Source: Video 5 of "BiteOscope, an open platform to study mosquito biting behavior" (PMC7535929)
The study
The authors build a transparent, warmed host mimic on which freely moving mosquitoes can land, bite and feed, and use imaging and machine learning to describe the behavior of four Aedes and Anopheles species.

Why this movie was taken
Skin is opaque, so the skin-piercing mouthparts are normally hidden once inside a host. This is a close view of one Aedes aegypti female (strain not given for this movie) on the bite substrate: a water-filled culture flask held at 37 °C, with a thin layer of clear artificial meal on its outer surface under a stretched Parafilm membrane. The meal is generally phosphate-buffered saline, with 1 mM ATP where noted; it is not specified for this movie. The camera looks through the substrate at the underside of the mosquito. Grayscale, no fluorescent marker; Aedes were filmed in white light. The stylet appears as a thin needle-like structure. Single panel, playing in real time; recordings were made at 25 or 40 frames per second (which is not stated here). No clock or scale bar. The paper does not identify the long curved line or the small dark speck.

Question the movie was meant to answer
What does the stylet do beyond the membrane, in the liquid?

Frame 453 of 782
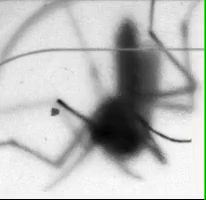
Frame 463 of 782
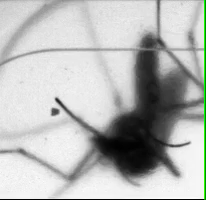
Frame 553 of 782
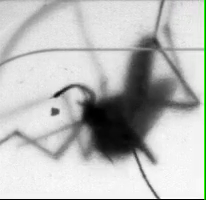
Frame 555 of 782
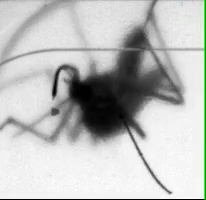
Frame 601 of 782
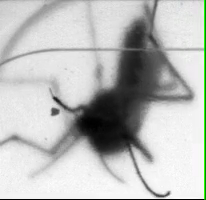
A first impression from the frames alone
The labium folds deeply while almost no stylet shows; the stylet appears later, as the fold opens. Seen: at 553-555 the labium is bent into an arch and then a hairpin around a fixed tip, yet only a short point stands in the liquid. By 601 the labium is far less folded and the visible stylet is much longer. Known: the labium buckles because the bundle goes in while the sheath stays out, so folding is usually read as a sign of insertion depth. Inference: the missing bundle length must be bent inside the folded labium, taken up by head height, or pointing at the camera, and the thin liquid layer limits the last option. Buckling may therefore come before deep entry (store slack, then advance) and be a poor measure of depth.

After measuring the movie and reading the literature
Mosquito mouth sheath folds before needle shows
In one bite, a mosquito's mouth sheath bent into a hairpin as she lunged while only a short point of the needle was visible from below, and a longer needle was seen only later; whether the needle was really shallow at the fold cannot be told from this single view.

The test that this claim most needs, a side view or other measure of insertion depth, cannot be run on this movie, and no other bite repeats it: 1 of 1 visible insertions here, 0 of 4 other movies opened, three of which hide or cover the labium.

A biting mosquito pushes a bundle of stylets through the surface while the sheath, the labium, stays outside and bends. This is stated in print (PMC5730186). The first reader claimed that here the labium folds deeply before much stylet has gone in.

The fold is real. With its tip pinned, the labium goes from nearly straight (arc/chord 1.02 at frame 549) to a hairpin (1.98, 181 degrees, 555), relaxes at 561, folds again at 567 and loses its visible arch by 571. The dark body core moves about 30 px as the fold forms. The visible stylet has a median of 6 px through the fold, grows from about 587, peaks at 14-15 px in 613-637 and falls to about 5 px by 663-699.

Several measurements go against the account as written. The tip was already through at 541-551. The tracker reads 10 and 7.5 px in the most folded frames, though the images show a short point. The stylet does not lengthen as the fold opens, since about 16 file frames pass first. And the opening is partly projection: at 571-595 only 28-30 of about 54 px of labium is visible, and the head is no closer laterally when the stylet is longest.

Where is the missing bundle? I see no line across the inside of the hairpin, and row profiles find none except one dip on a probable leg in 553, while the stylet in liquid is found in 607 and 625. That test is weak: rows cross the expected line obliquely, edges are untested, and the control is in better focus. A second inner line near the head from about 541 could be bundle or palp. A stylet pointing at the camera remains possible.

I read the event as sheath and bundle buckling together under a lunge, followed by advance (about 50%). Thrust as cause and 'store slack, then advance' are untested. What survives is narrow: in this bite, in underside projection, labial folding and visible stylet length did not rise together.

The source paper reports stylet bending and retraction, with no labial folding in the text searched or Figure 1; Figure 1 supplement 1 was known only by legend. The older classic descriptions were not read. One event, two dimensions, unknown frame rate: modest interest.

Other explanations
1) Deep insertion along the optic axis, stylet seen end-on (about 25%). For: only lateral projection is visible; 1.6 mL is spread on the top of a '70 mL' flask, which on an assumed 25 cm2 face is about 0.6 mm, roughly 19 px if the proboscis is ~2 mm (assumptions), enough to hide much of a ~25 px difference. Against: no clear line across the hairpin (weak test, above); liquid under stretched film may be thinner. Not excluded. 
2) Ordinary labial bending with the bundle partly freed near the head, usual fold-depth relation intact (about 15%). For: inner line at the base from about 541; triangle at 601-645; two lines in Video 2. Against: the inner line could be a maxillary palp; slack could not be measured. 
3) Head height accounts for the fold (about 10%). Against at 555: the labium is nearly unforeshortened (55.5 px against 53.5 at 463). For at 571-595: half the labium is missing from the projection. 
4) Duplicate, blurred or spliced frames: rejected, since the fold is seen in several unique images and the duplicates follow the regular pattern.

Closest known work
Nearest opened: PMC5730186 (passages) states that the fascicle penetrates while the labium bends and the labella stay on the surface. Same: labial bending with pinned tip. Left as new: the order in one bite, hairpin first and long visible stylet later. PMC5760625 (passages): labium as a guide raising the buckling load; same mechanics, no live folding. PMC3521732 (passages): fascicle tip bends strongly in skin, Anopheles; no labial measure in those passages. PMC4549640 and PMC10336119: nothing on labial folding in the passages found. Ramasubramanian 2008, Gordon and Lumsden 1939 and Griffiths and Gordon 1952 are cited but were not read and may already describe it.

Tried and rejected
Two ridge trackers for the stylet locked onto the labium or stopped at the labellum; the third is used and was not validated blind. Bundle slack at 601-645 was not measured reliably: end-points lie under the head and the short line may be a palp. The same order could not be looked for at the first bite, where the labium is hidden. The idea that the fold is a splice or duplicate artefact was rejected.

